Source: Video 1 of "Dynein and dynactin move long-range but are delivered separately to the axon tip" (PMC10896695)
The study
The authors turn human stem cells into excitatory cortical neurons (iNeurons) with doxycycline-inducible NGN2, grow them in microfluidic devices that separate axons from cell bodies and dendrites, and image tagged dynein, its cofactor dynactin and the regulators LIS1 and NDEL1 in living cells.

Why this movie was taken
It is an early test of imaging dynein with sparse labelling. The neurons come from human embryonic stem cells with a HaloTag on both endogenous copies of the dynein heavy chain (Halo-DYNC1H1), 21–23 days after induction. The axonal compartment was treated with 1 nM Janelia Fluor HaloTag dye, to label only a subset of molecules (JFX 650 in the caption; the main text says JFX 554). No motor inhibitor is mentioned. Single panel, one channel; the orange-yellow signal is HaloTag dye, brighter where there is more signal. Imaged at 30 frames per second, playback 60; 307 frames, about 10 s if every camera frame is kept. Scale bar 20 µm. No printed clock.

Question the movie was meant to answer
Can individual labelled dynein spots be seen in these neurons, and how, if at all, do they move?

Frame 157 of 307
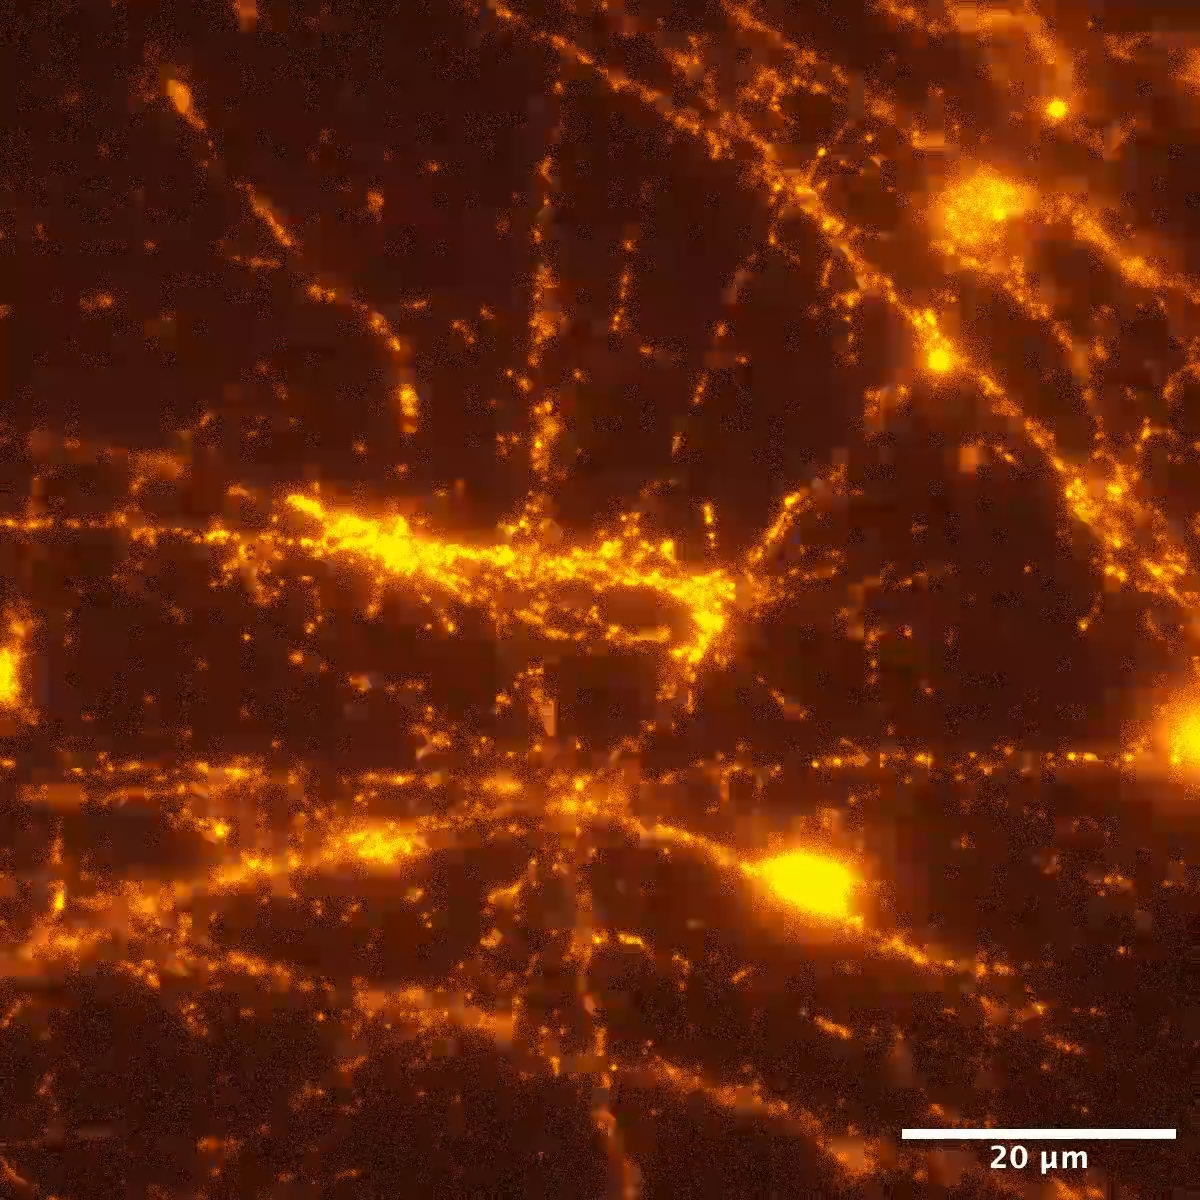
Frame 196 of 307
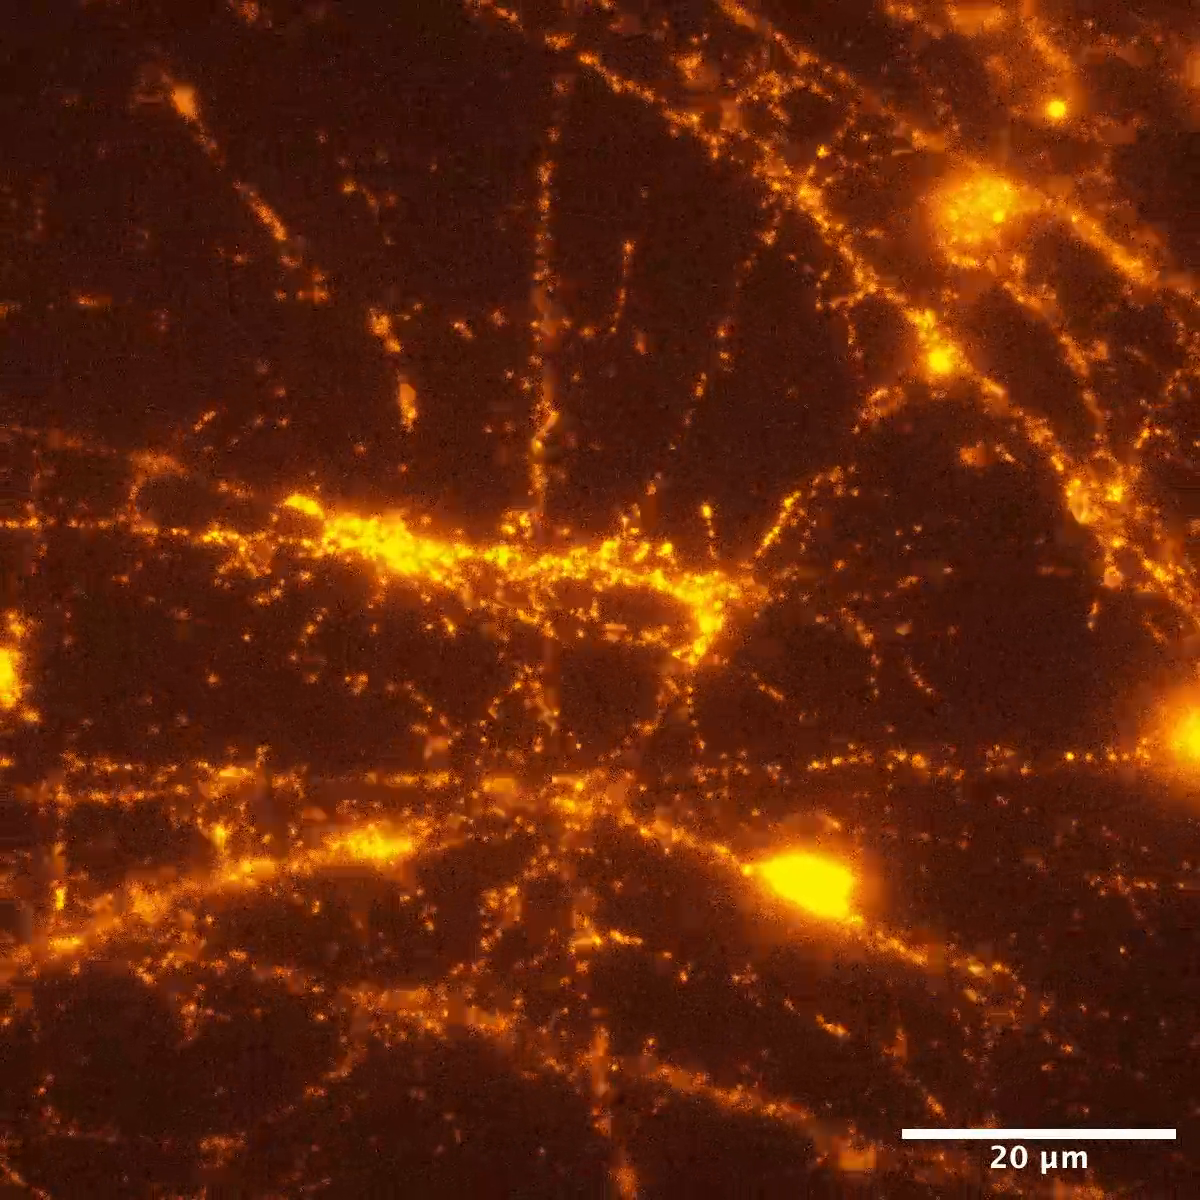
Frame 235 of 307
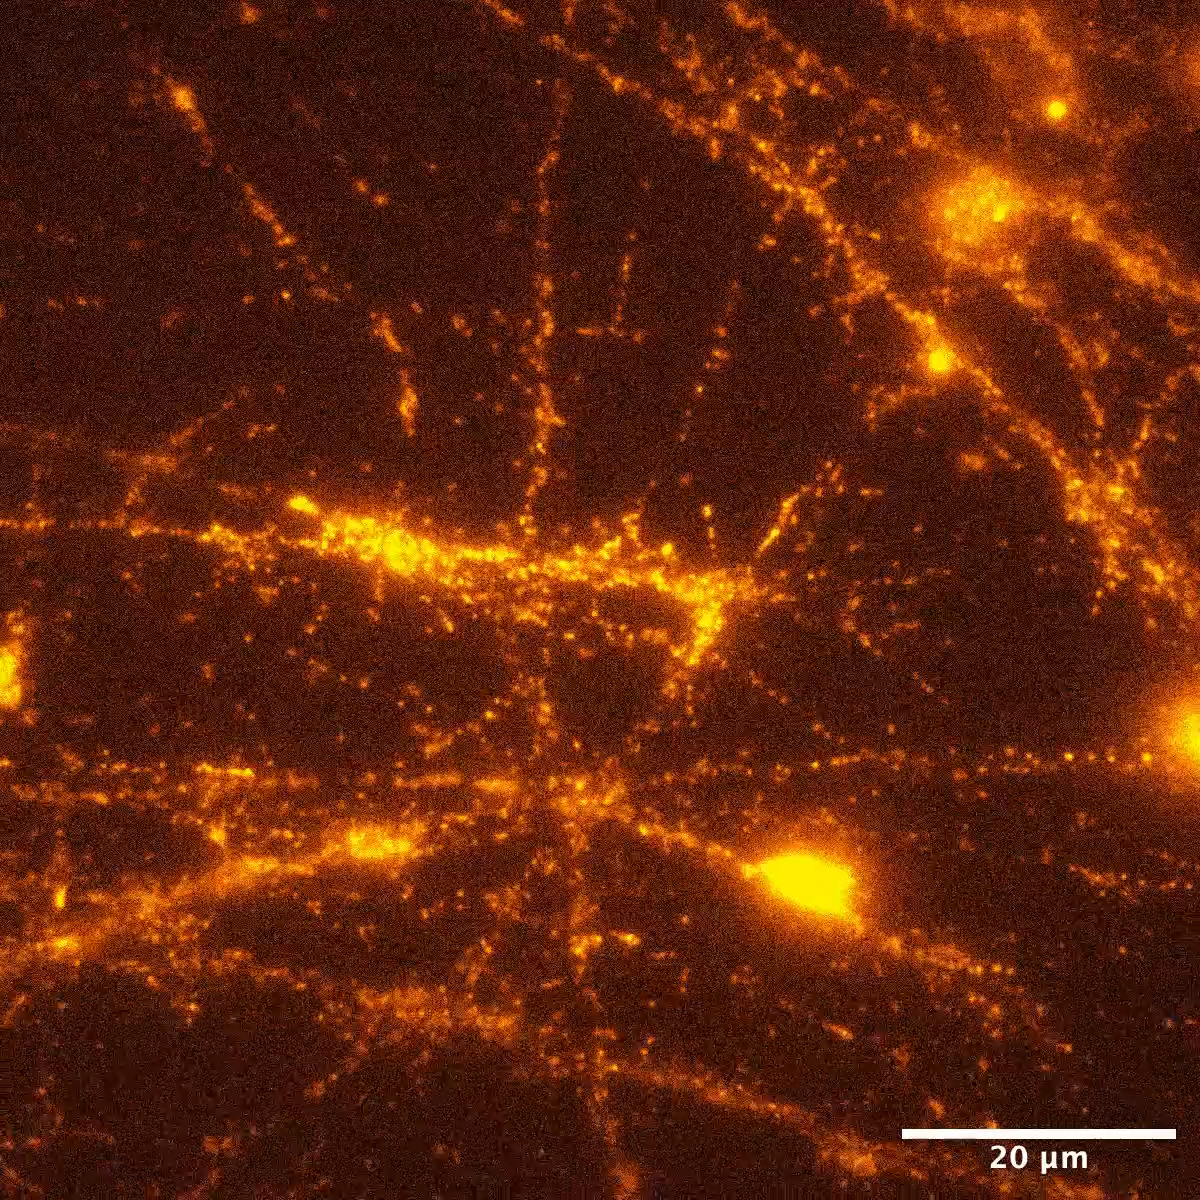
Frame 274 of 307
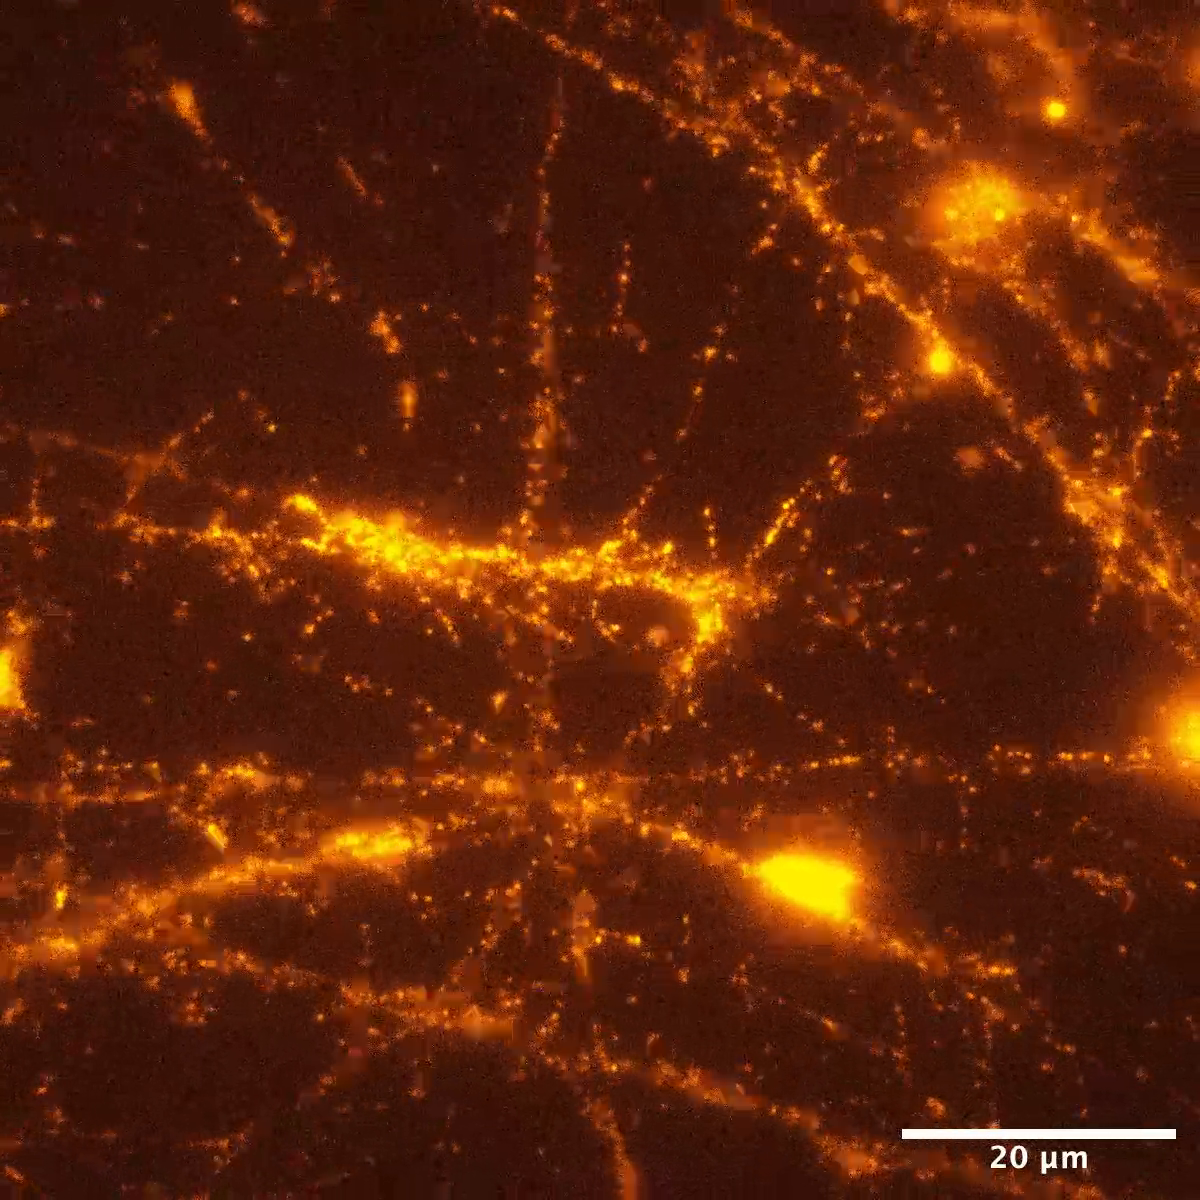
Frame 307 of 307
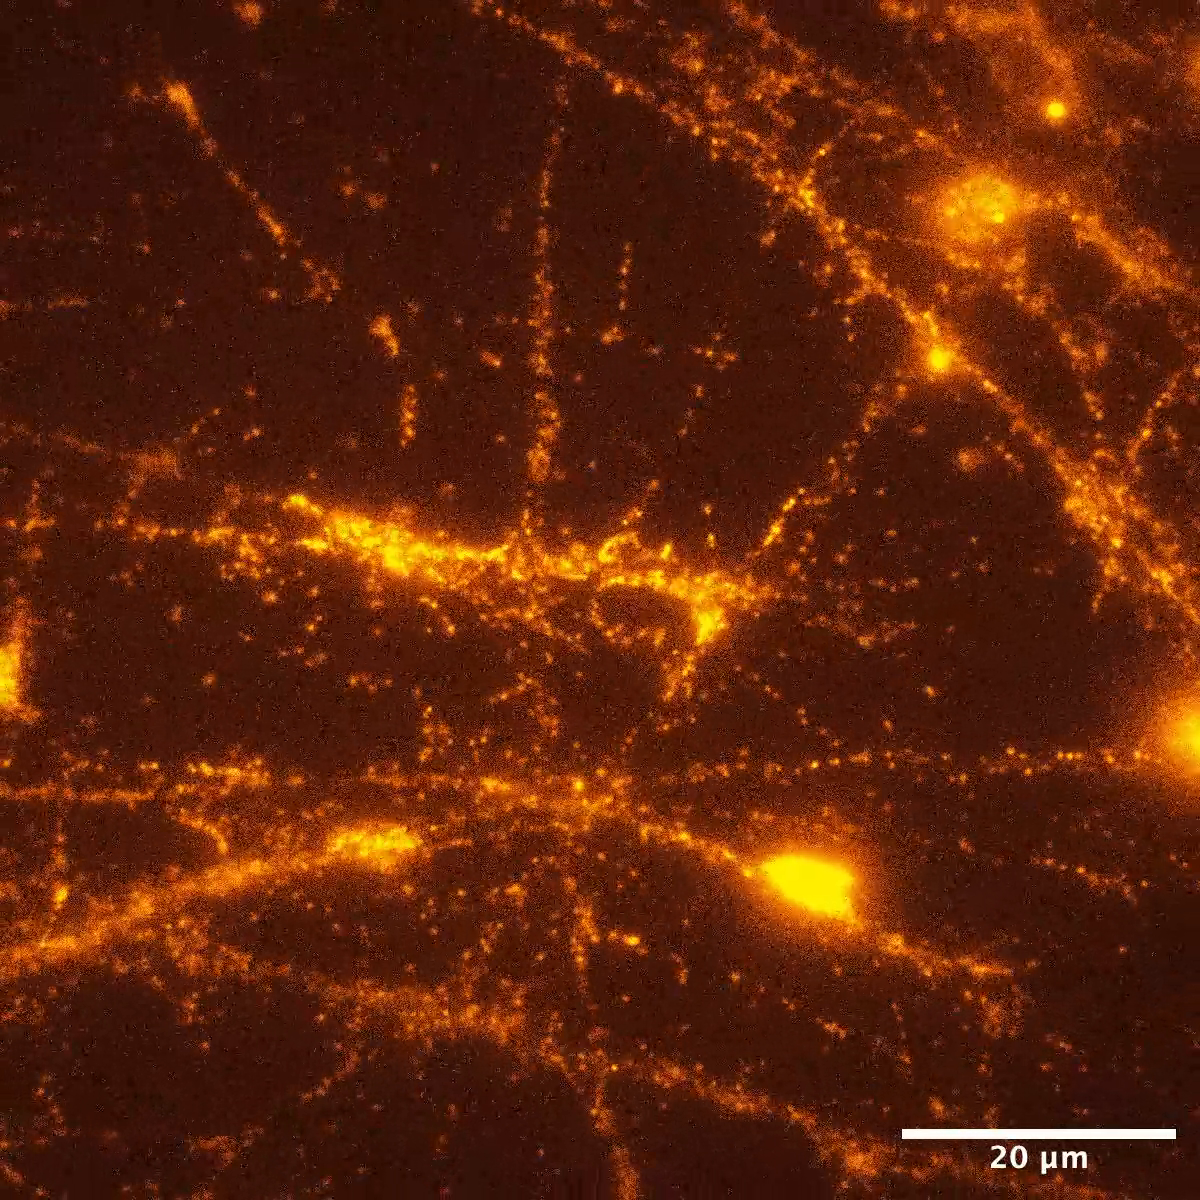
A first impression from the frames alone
Labelled dynein fills a stretch of neurite while the rest of the field fades. Seen: early on this stretch holds one bright spot and sparse faint ones. From about frame 145 it becomes a closely beaded streak that lasts to the end, and the notes measured a gain of about a fifth while the field dimmed. Established: bleaching can only remove signal. Inference: dynein entered the stretch from the bright spot or the body, or the process moved closer to the focal plane. If it is entry, it is a small burst of dynein released locally and then held, rather than a steady stream.

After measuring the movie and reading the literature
Mobile dynein spots gather in one neurite stretch
In one neurite of one movie, a 3–4 µm stretch really does gain labelled dynein while the rest of the picture bleaches, but the gain builds over several seconds from spots that keep moving, so ordinary reshuffling of mobile dynein explains it better than a burst that is released and then held, although a small tilt of the neurite has not been excluded.

Dynein in these neurons was labelled sparsely so that single spots could be seen. The first reader noticed one stretch of a process, just above the hooked end of a bright body, growing brighter while everything else bleached. This is one stretch in one movie.

Two tests limit what follows. No fill or membrane marker exists, so a slight tilt of this process cannot be excluded. And no individual arrivals could be tracked, so the source of the added dynein is unknown.

The gain is real. Along 3–4 µm, background-subtracted signal rises 19–36%, depending on the colour channel, while the field falls by about 20–25%. Drift is negligible and no frames repeat. Gains this large are uncommon but not unique: 2 of 800 bright segments sampled in this movie, and 13 of 1023 at a lower brightness cut-off.

It is not a sudden event at frame 145. The rise is centred near frame 141 and takes several seconds. It is also narrow: a wider band is flat in raw units, and after bleach correction the whole process holds a nearly constant amount. The stretch gains while its base, the bright-spot region and a parallel strand lose.

That fits dynein changing place locally, but the donor is not shown. The bright spot loses signal mainly before the rise, and brightening begins nearer the body. The parallel strand's loss could match about 60% of the late gain, yet the two strands fluctuate together rather than in opposition (+0.35), which counts against simple transfer and is compatible with bleed-through or shared focus. The base dims after the gain starts.

The dynein is not held as fixed spots. The bright pattern's correlation falls to 0.26 in 0.7 s, while 4 of 4 paths in NEM-treated axons stay at 0.91 or higher. NEM axons showed no brightening segments at any cut-off, but at the brightness of this stretch the sample was too small to matter (0 of 100 against 10 of 800). The raw gain is about four ordinary spots, and simulated counting noise easily gives such a change between snapshots, an upper bound because the data average over seconds.

Tilt is the main rival. Strand width and centre hardly change while amplitude rises, and isolated spots elsewhere keep their width, which argues against it without settling it.

The source paper already says most spots here diffuse freely and move in and out of focus, and Fig. S1C shows such tracks. It does not describe this stretch. The burst-and-hold reading is not supported; redistribution of mobile dynein is the likeliest, unproven, cause.

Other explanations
1. FOCUS OR TILT of this process, about 23%. For: base and spot regions dim while the middle brightens; bright spot shifts about 14 px (1 µm) toward the body; local contrast near the body rises through the movie; main and side strands fluctuate together (+0.35); the paper notes spots moving in and out of the focal plane. Against: main-strand sigma stays 3.7–4.3 px and its centre moves under about 1.5 px while amplitude rises about 1.6-fold; isolated spots keep their median sigma (2.9–3.4 px); the contrast rise is gradual and partly bleaching or loss of saturation. Not excluded.

2. BURST RELEASED FROM THE BRIGHT SPOT, THEN HELD, about 5%. For: the spot dims over the movie and splits. Against: bleach-corrected spot-region signal drops mainly in frames 1–40 and is 1208–1378 through most of the rise; the gain starts nearer the body; the late pattern decorrelates within a second. Its lag-zero correlation with the stretch is positive.

3. DIRECTED MOTOR-DRIVEN ENTRY FROM THE BODY, about 6%. For: outward order of onset, about 131 to 173; base weakly anticorrelated. Against: no clear set of processive diagonals in the kymographs, judged by eye.

4. DISPLAY OR COMPRESSION ARTEFACT, about 1%. Against: same sign in every channel mixture, sustained, not field-wide.

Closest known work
NEAREST: PMC10896695 (source; passages and figures opened): same movie; reports mostly freely diffusing dynein. Left as new: only that one 3–4 µm stretch gains signal over about 3 s, n = 1.

PMC4893161 (passages opened): dynein-GFP in hippocampal axons; ~1 µm/s anterograde events enter bleached regions and dynein accumulates distally. Differs: minutes to hours, kinesin-driven; its authors infer from slow recovery that distal dynein is not freely diffusing, which speaks against assuming free diffusion everywhere.

PMC10798859 (passages opened): single dynein in HeLa binds microtubules for about 0.59 s and then diffuses. Same time scale as the decorrelation here; no local enrichment described in the passages read.

PMC9635824 (search opening only): retrograde microtubule flow; considered for the bright spot's drift, not read.

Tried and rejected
Stage drift: at most 0.35 px. Repeated frames: none. Colour-table dependence: 1.19–1.36 in all mixtures. Field-wide refocusing: isolated spot width stable. Strands converging sideways: separation stays about 10 px. Whole-process sliding: bright spot and a base spot move about 8–14 px toward the body, compaction only about 10% (by eye). Counting beads: about 2 per frame without a clear trend while the floor rises from about 100 to 160–180. Side strand as proven donor: amounts fit about 60% of the late rise, but short-term correlation is positive, so withdrawn as a shown source. Video 3: unsuitable.

